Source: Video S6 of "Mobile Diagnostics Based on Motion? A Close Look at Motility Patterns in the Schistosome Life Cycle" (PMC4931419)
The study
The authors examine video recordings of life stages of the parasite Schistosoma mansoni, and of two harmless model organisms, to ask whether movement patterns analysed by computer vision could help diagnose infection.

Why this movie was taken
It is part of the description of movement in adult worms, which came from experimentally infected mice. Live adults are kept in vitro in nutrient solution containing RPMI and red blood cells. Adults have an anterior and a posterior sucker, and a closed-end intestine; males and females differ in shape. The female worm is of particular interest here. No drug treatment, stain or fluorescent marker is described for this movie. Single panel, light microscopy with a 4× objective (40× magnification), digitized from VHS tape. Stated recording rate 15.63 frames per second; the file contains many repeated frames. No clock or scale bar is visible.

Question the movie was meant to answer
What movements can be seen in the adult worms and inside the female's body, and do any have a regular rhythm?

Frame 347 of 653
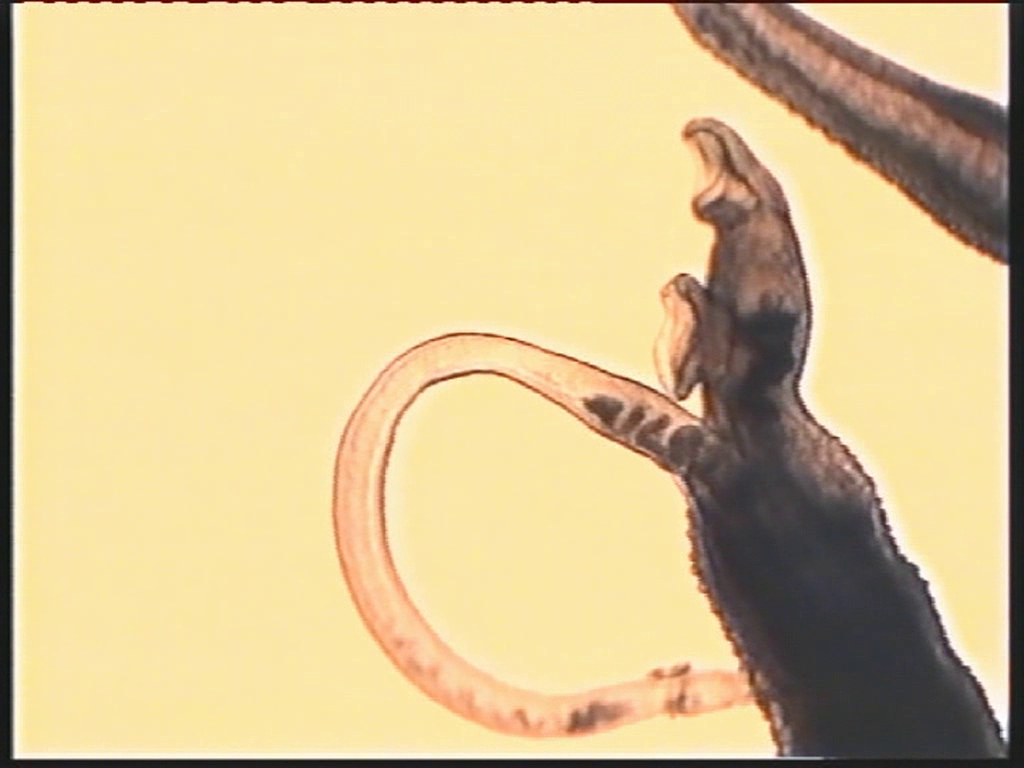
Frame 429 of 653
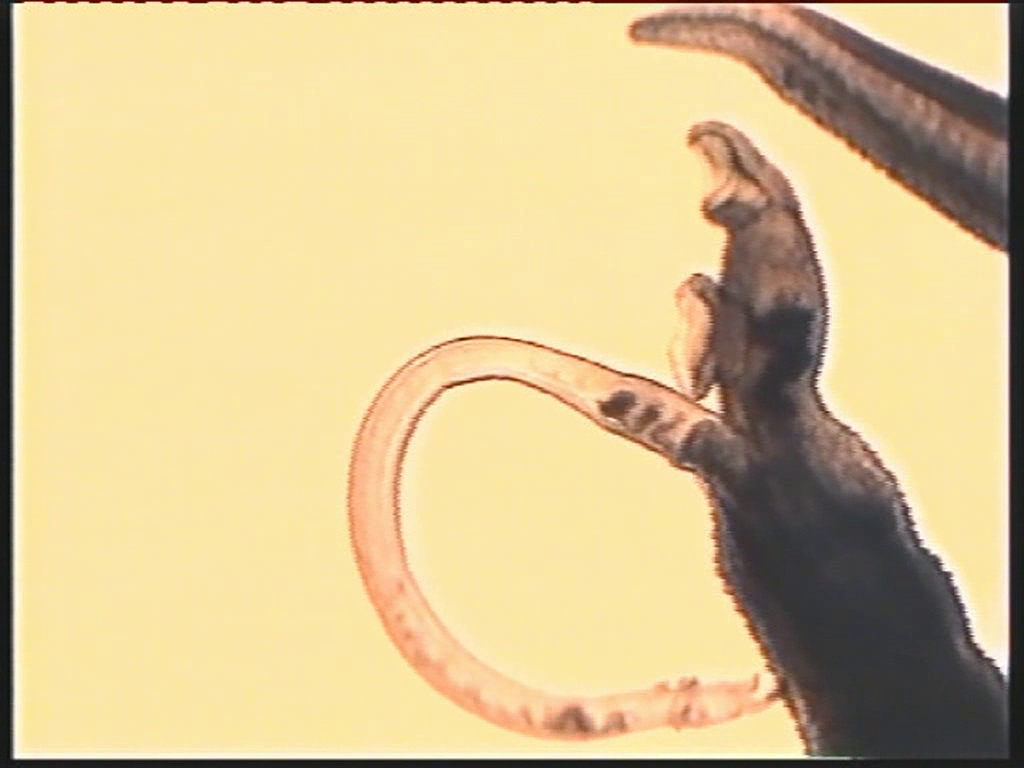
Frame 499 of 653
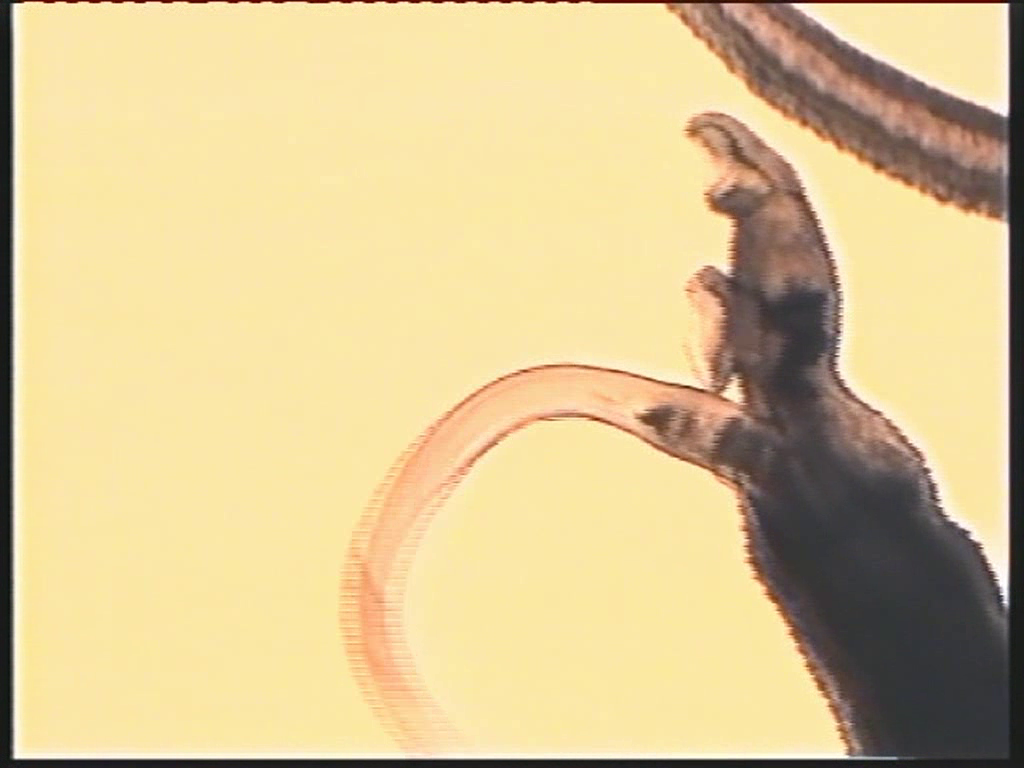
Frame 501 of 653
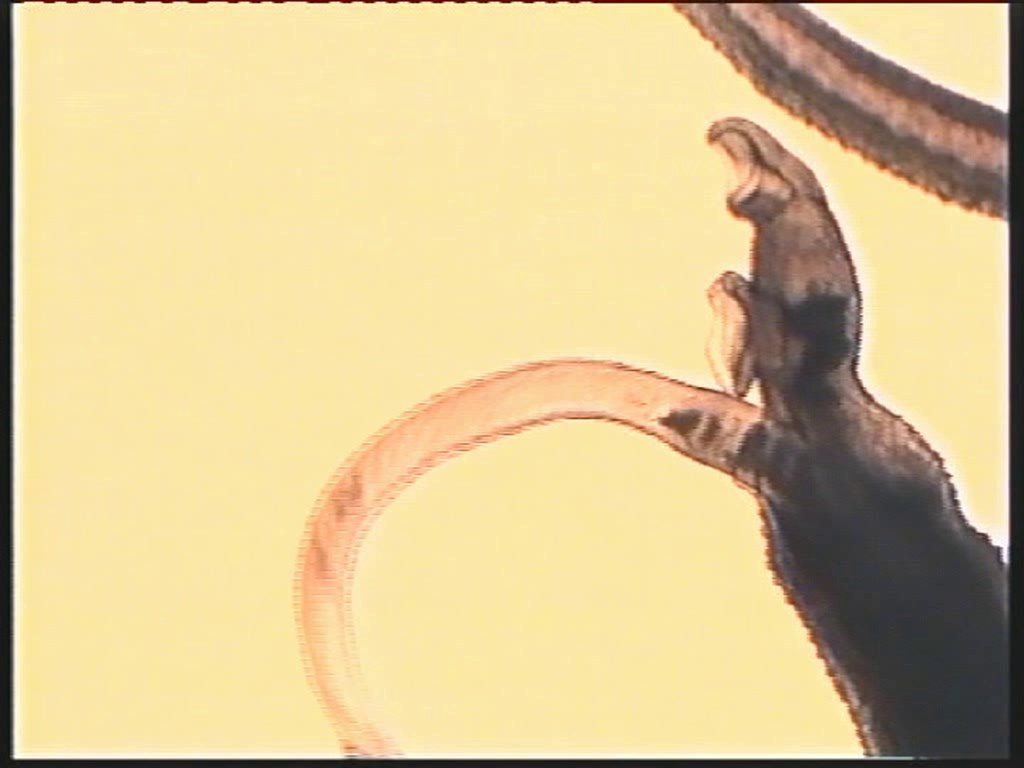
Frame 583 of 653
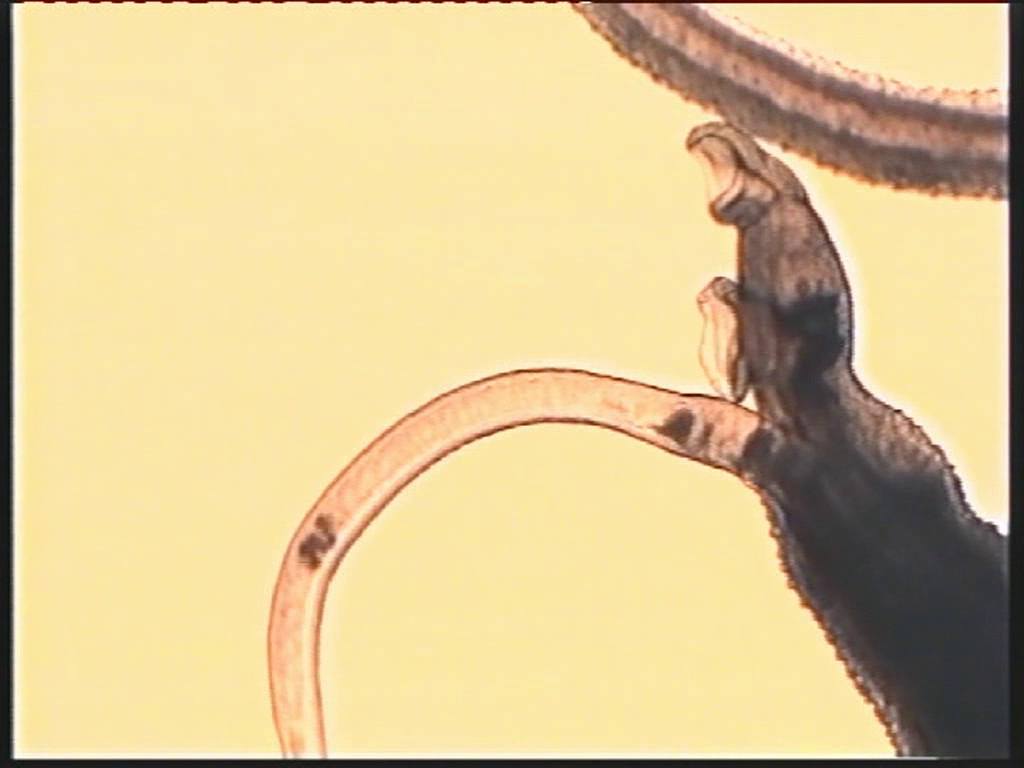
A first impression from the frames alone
A subsecond pacemaker-like pulse stays put and is separate from long-distance transport. Frame-by-frame notes count the block tapering headward and rounding up about every 11 frames (347-489) and about every 12 (507-627), or 0.7-0.8 s at the stated rate. The block does not advance. The pace holds while the female is curled, after she unbends, and as a returning bolus approaches. The background does not explain a fast stationary beat alongside transport lasting seconds. Inference: a local gut-wall oscillator may churn contents. Alternatively, a beating neighbouring organ such as a reproductive duct could dent the gut from outside. The contact sheets sample too sparsely to show the beat, so this rests on the earlier frame-by-frame notes.

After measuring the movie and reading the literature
Fast beat inside the female, already reported
In one female blood fluke in one video, a dark patch really does change shape in a fast repeating beat at one spot, but it is most likely the 156-per-minute pulsing that the authors already report for this video and assign to the egg-forming chamber (ootype).

What could not be tested comes first. Only one female in one movie shows this region (0 of 3 other movies opened do), the tool gives every second frame, and no image resolves the wall of the ootype or gut. The driving organ is therefore unknown from the pixels.

The beat itself is real. The foremost dark block in the female goes from pointed to rounded and back. Tip, elongation and area (3 of 3 measures) share a period of 10.95-11.0 file frames over frames 207-645, beyond all 2000 red-noise surrogates. Support is strongest in frames 307-497 and weaker outside, where 1 of 3 measures passes in each short part. The rhythm is concentrated in the block: in frames 347-489 none of 3 control boxes has a peak near 11 frames, and in 517-645 only a weak one appears at the male edge.

Three parts of the first reader's account do not hold. The pace is not constant: it lengthens to 12.3-12.6 frames after she unbends (chance of no lengthening 0.005-0.0175). The beat is uneven: one-beat autocorrelation is 0.12 against at least 0.54 expected for a strict beat, and intervals tend to alternate; tape judder or sampling may contribute. And 0.7-0.8 s is probably too long. S5 and S1 repeat about one frame in six, which points to 25 fps PAL in a 30 fps file. If S6 is alike, which is inferred, the rate is about 165/min falling to about 145/min.

The source paper's caption for this video reports rhythmic ootype contractions at 156/min, alongside gut transport. At 30 fps that is 11.5 frames, between the two measured periods. At the stated 15.63 fps it would be 6.0 frames; scanning the neck found no separate rhythm there, although the scan recovers injected signals of 8 grey levels. A fainter one is not excluded. So this is very probably (80%) the rhythm already reported, which the authors also keep apart from transport.

Whether the ootype or the gut wall drives it is open. The caeca pass round uterus and ovary before uniting, so an ootype just ahead of the ovary could press on this block. But what is seen moving is gut pigment, and a local gut oscillator stays possible.

Figure 4 has no trace or arrow; Figure 5 is unrelated. Left beyond the paper: the place of the beat, its slowing, its unevenness, and the mismatch between 156/min and the stated frame rate.

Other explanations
(a) Gut-wall oscillator where the caeca join, named ootype by the authors: about 20%. For: the moving object is gut pigment, with a phase difference from tip to rear of the block. Neutral: the blobs behind do not share the beat. Untested: needs gut wall and ootype resolved together. (b) A second rhythm, distinct from the authors' 156/min: about 15-20% (the complement of A). For: 82-86/min if the file truly plays at 15.63 fps. Against: no separate 6-frame rhythm found in the neck. Not tested: parts of the worm outside the neck crop and under the male. (c) Repeated-frame or digitizing artefact as the source of the beat: <3%. Against: sister files repeat on a 6-frame cycle; controls lack the peak; shape change is visible. It may still add to the uneven intervals. (d) Whole-worm twitch or registration error: <5%; female wall and male edge lack a comparable peak.

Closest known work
PMC4931419 (source, opened): same video, rhythmic contractions at 156/min; it names the ootype and gives no trace. PMC4133383, Schistosome Feeding and Regurgitation (opened): esophageal peristalsis, 'intense motor activity in the anterior gut' and anatomy of the female caeca; no rate for a local beat in the passages read. PMC5646872, PMC3542114, PMC4055629 (not opened, abstract openings only). Left as new: only the place of the beat, its slowing and its unevenness, in one animal.

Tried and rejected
Green-channel tip trace merged the block with the body outline and its spectrum disagreed (peaks 8.7, 23.6, 12.3 frames); replaced by red-channel tracking. S6 could not be reopened at full rate, so periods under 4 file frames and the main file's own repeat cadence are out of reach. Permutation tests left many single measures above p 0.05 in short windows (length and skew especially); AR(1) surrogates used instead. A true 22-frame cycle was checked because of the alternating intervals: the 22-frame band is 0.12-0.61 of the 11-frame band, so it is not dominant. Phase-folding showed no separate ootype wall.

